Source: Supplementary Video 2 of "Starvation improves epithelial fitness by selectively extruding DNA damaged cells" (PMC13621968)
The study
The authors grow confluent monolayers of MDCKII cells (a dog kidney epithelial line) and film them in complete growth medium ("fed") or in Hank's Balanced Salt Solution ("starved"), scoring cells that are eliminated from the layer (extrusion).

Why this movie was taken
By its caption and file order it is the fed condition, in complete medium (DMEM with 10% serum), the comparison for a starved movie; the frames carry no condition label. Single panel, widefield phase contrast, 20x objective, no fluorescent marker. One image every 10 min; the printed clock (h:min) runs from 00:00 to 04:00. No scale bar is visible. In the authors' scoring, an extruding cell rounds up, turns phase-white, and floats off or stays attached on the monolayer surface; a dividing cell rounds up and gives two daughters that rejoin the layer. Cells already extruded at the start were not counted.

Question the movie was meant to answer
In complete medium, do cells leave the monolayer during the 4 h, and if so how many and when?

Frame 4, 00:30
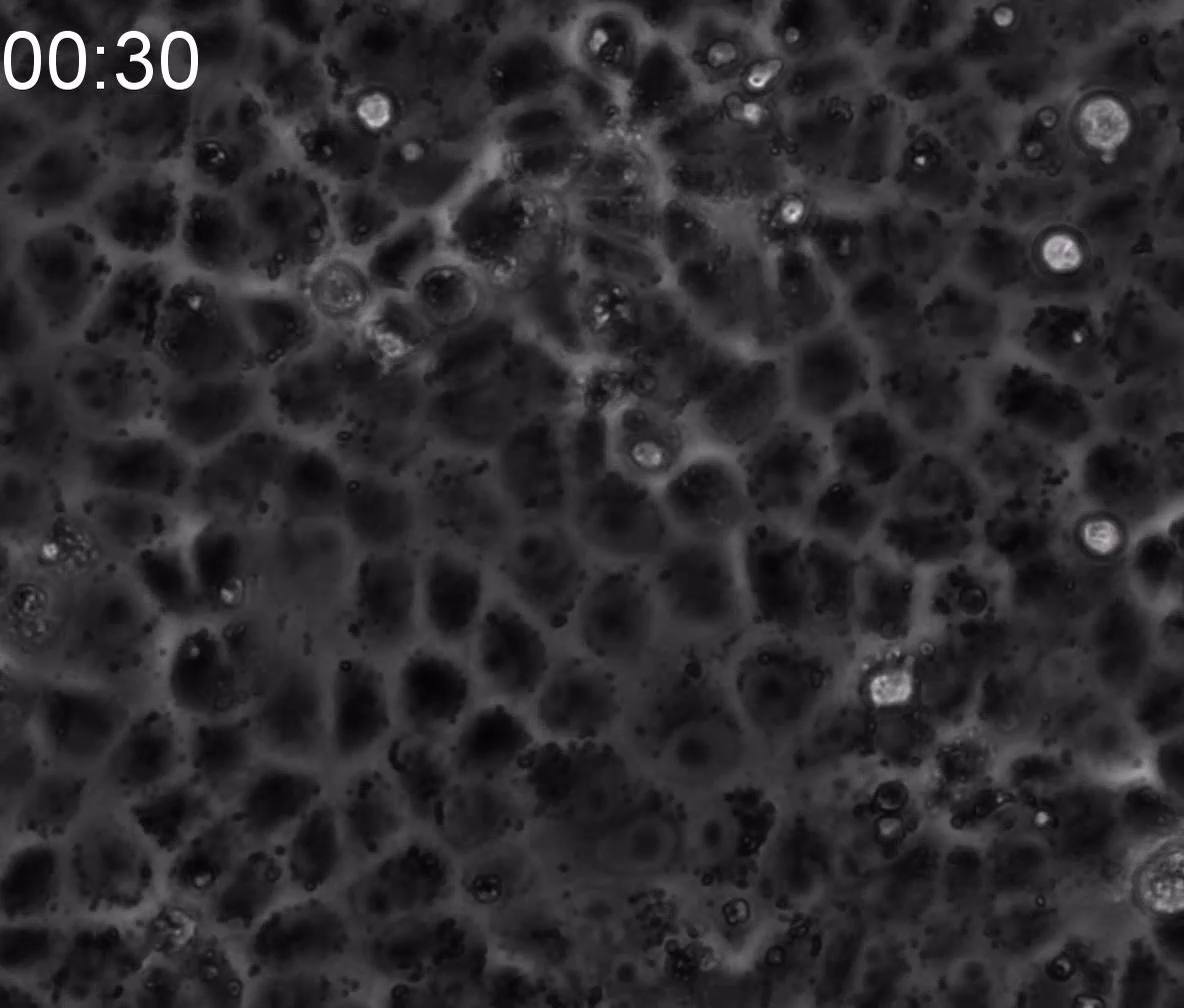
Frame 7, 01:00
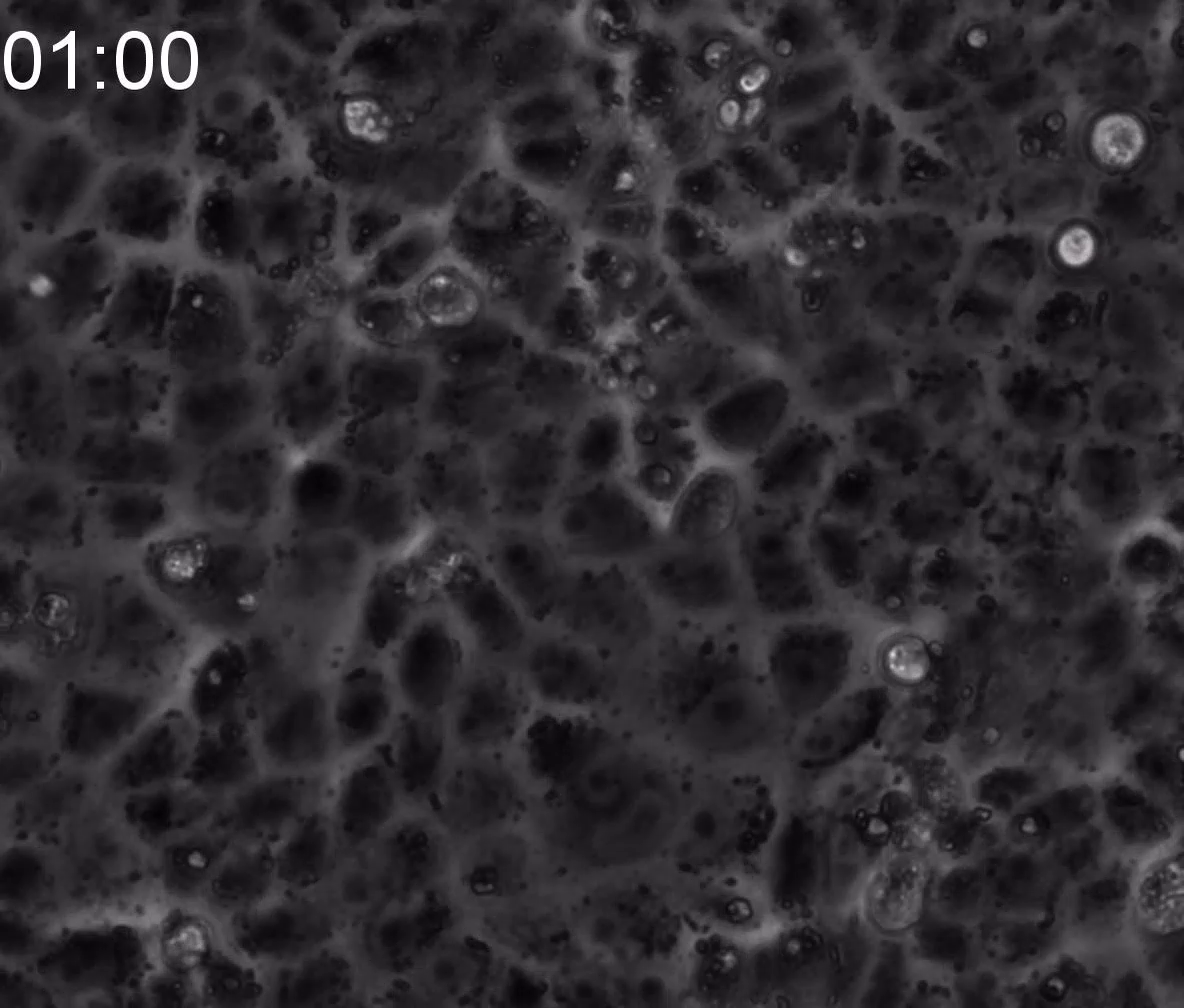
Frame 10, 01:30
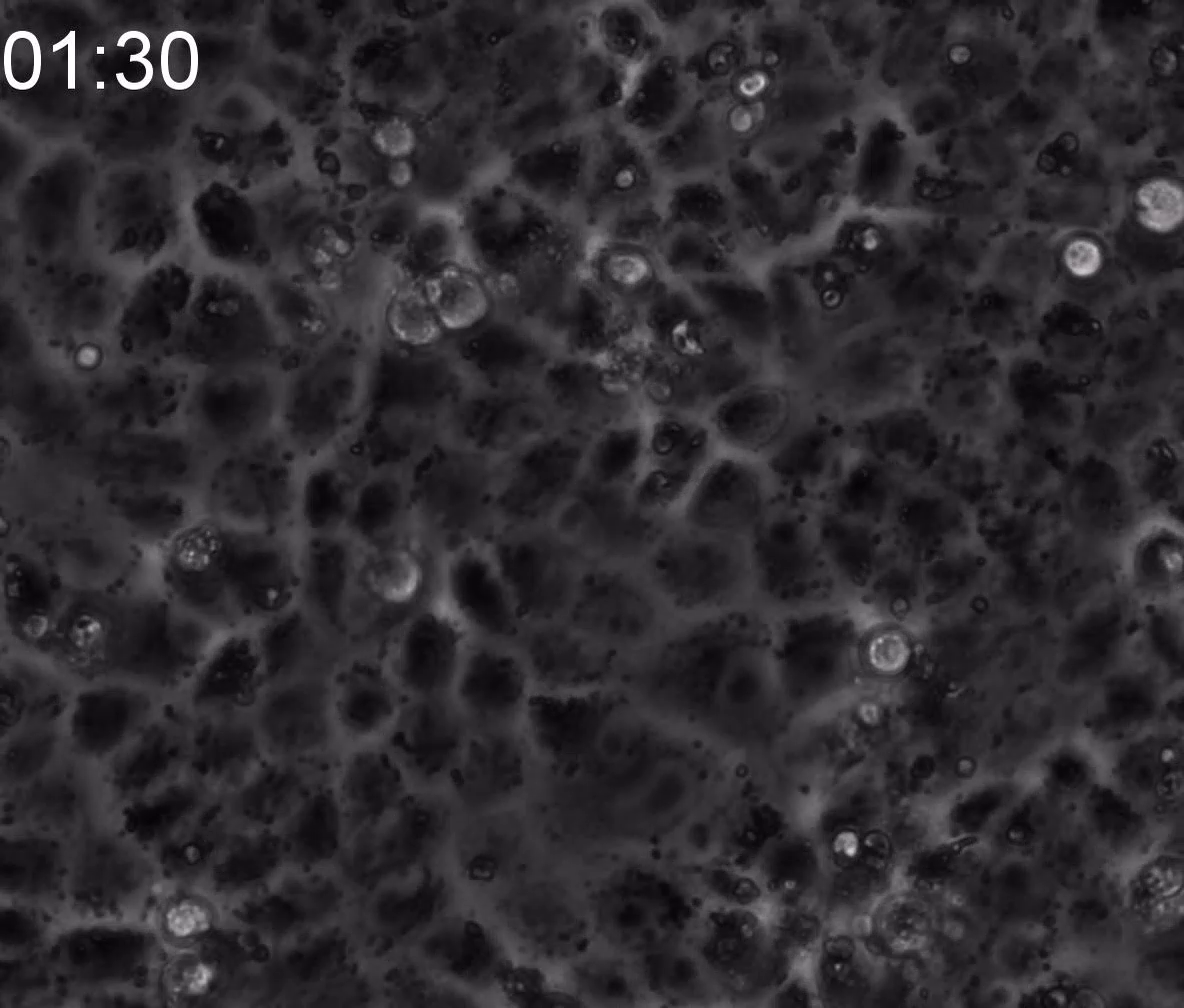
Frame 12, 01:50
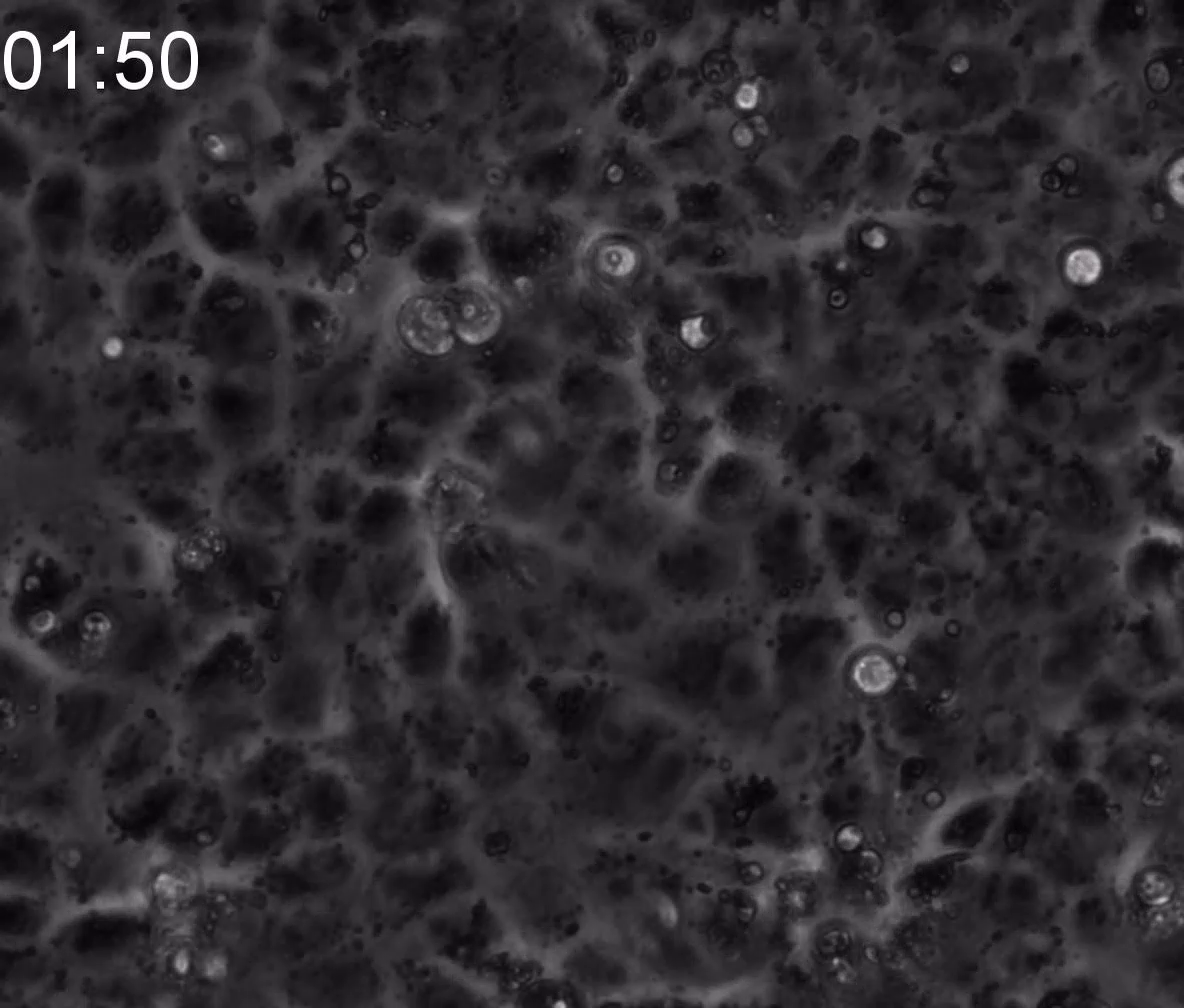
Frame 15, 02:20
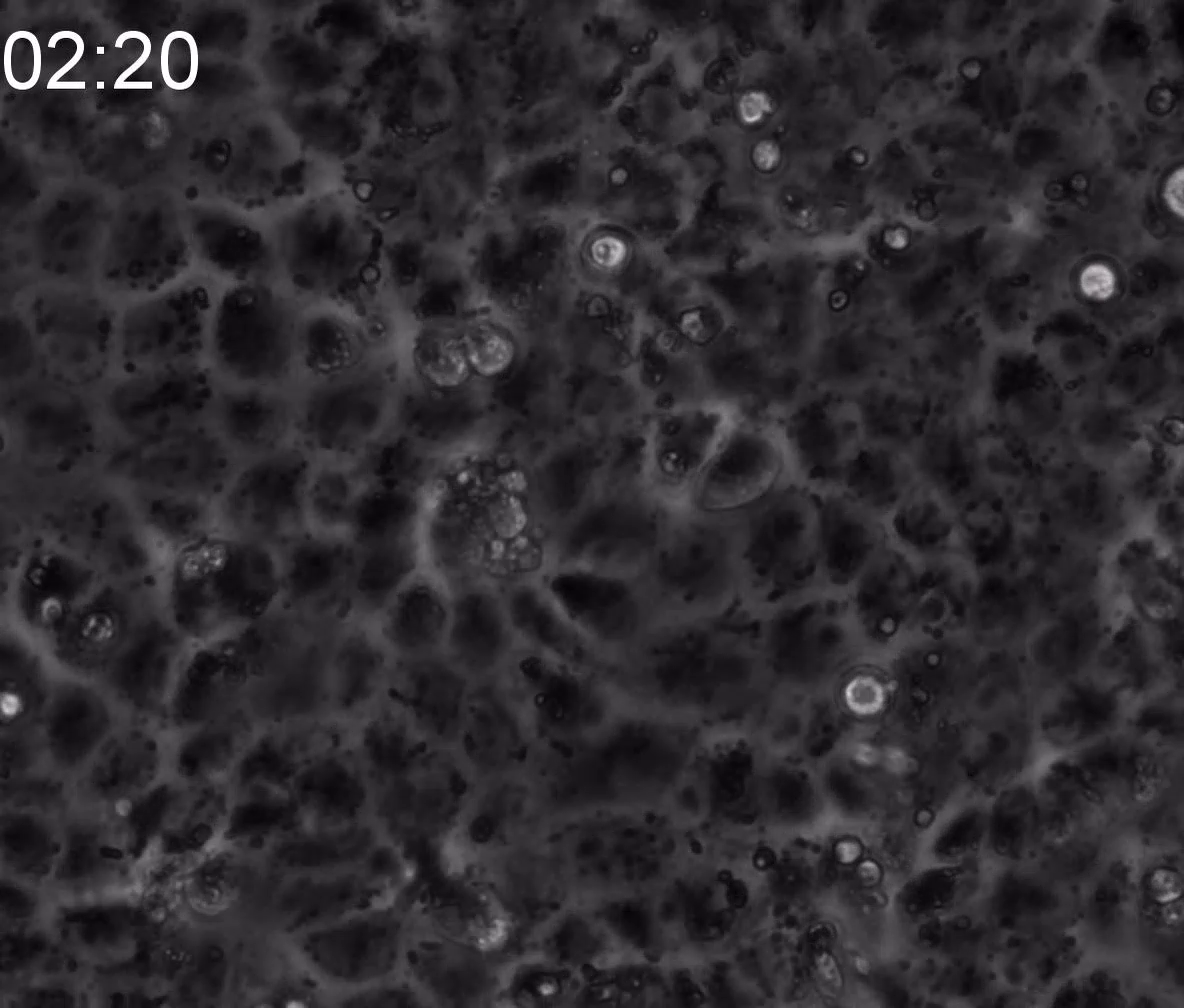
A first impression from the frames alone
A probably uncounted death at 00:40 whose corpse is kept beside or inside an intact cell for about two hours. Seen: at 00:30 this place holds dark cells with only one small granule nearby. At 00:40 a bright granular cluster appears there, compacts by 00:50, and stays at the edge of a dark cell outline until about 02:40 without floating off. The notes treat it only as older granular remains, so it may be a further loss. Inference: the corpse could be partly engulfed by its neighbour, or simply stuck on the surface. Established: epithelial cells can engulf apoptotic neighbours. The adjacent dark cell then rounds and turns phase-white from 02:40, so the possible engulfer or nearest neighbour is later lost itself. Settled debris at 00:40 is not excluded.

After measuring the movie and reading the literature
Likely an old corpse moved, not a new death
A clump of dead-cell granules appears on a pair of kidney cells in the same ten minutes in which a similar clump disappears about 120 pixels away, so it is more likely an old corpse that moved than a new death, and it is not inside the neighbouring cell when that cell is later shed.

The test that matters most came out against the claim of a new death, and two tests it needs cannot be run: there is no optical section and no death or membrane marker in this movie.

What the first reader saw is there, once, in one field. Two smooth dark cells lie side by side at 00:20-00:30. At 00:40 a granular cluster sits on the left one, with local granularity rising from 3.9-5.0 to 17.3 and then 22.4. It compacts and is visible in all 15 frames from 00:40 to 03:00, faint at 03:10. It drifts roughly with the sheet, although single steps disagree by up to about 11 pixels. Camera and brightness are steady.

I first took this for a cell breaking up where it stood. Looking for a source changed that. An older granular corpse about 120 pixels to the left, in place from the start, vanishes in that same ten minutes: its signal falls from 9359 to 94 while the new site's rises from 4124 to 9539. Strong bodies seldom vanish; the search flagged 3 to 9 in the whole film depending on threshold, though it missed this one and so undercounts. The dark area of the cell pair drops and then recovers, and a dark lobe stays beside the cluster, as if the left cell survived beneath. The simplest account is an old corpse that was moved and stuck again, about 60%. Three points count against it: nothing was caught in transit, the cluster's signal later rises to 15618, and texture matching could not identify the body (0.61, controls 0.41-0.78). Death in place stays possible at about 30%.

The engulfment idea is weak whichever is true. The cluster seems enclosed by one dark outline at 00:50-01:20, but in 4 of 4 frames from 02:40 to 03:10 it is outside the right-hand cell, which brightens and is phase-white by 03:20. Earlier uptake and release, or uptake by another cell, is untested. So is any causal link between corpse and second loss: this is one pair.

Two other movies gave no clear repeat, one searched with a weak test and one only glimpsed.

The source paper excludes cells already extruded at the start, so an old corpse would properly go uncounted. No figure could be opened, and the passages read do not discuss retained or engulfed corpses. The nearest opened paper, PMC5158079, already shows apoptotic MDCK cells staying on the layer and being taken up by neighbours. Nothing new is established. The practical lesson is that at ten-minute intervals a relocated corpse can look like a fresh death.

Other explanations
1. The left cell died in place at 00:40, about 30%. For: the cluster covers the left dark cell, whose smooth outline is lost in that interval; total signal rises further by 00:50. Against: the simultaneous loss of a nearby corpse; recovery of dark area. It would then need a chance coincidence, or the old corpse floating off at the same moment.
2. Other debris settled from the medium, about 10%. For: floating bodies cross the field. Against: less economical than the nearby source.
Separate question, whatever the source: was it engulfed?
3. Inside the right-hand cell when that cell was shed: about 3%; outside in 4 of 4 frames 17-20.
4. Held by that cell earlier and released, or taken up by or covered by another cell: about 15%. For: it lies within one dark outline at 00:50-01:20, and MDCK cells do take up corpses (PMC5158079). Against or untested: widefield phase gives no depth.
5. The corpse caused the neighbour's loss: untested, one pair.
6. Focus or display artefact: rejected.

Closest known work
PMC5158079 (opened): extruded apoptotic MDCK cells stay on the monolayer, neighbours extend protrusions over them, and debris is found in intracellular vesicles after 3 h; added apoptotic cells also attach to layers. Same: cell line, corpses attached to the layer for hours. Different: confocal and Annexin V evidence of uptake, fixed samples. Left as new here: nothing established.
PMC7810754 (not opened): neighbour actin during apoptotic extrusion. PMC13522565 (not opened): epithelial clearance of apoptotic cells in zebrafish.
PMC13621968 (source, opened in part): not discussed in the passages read.

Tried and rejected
My first reading, death in place at 75%, was withdrawn after a check showed a nearby corpse vanishing in the same interval.
Rotation-tolerant texture matching of old corpse to cluster: 0.61, 0.56, 0.54 for frames 5-7, controls 0.41-0.78, and the cluster against itself from frame 5 to 6 only 0.47. It cannot tell the bodies apart, so it counts neither way.
Automatic search for appearing, persistent granular bodies: four persistent hits in the main movie. One is this cluster, one at (661,324), frame 7, is partly similar beside older debris, one is an edge halo, one an ordinary large extrusion. In starved media-1 the viewed hits were bright cell borders and ordinary extrusions; thresholds suit that movie poorly, so it is not evidence of absence.
The vanishing-body search missed the old corpse's disappearance, possibly because the second corpse lies close by, so its rate is a lower bound.
Automatic tracking after about frame 16 jumped to other objects and was not used.

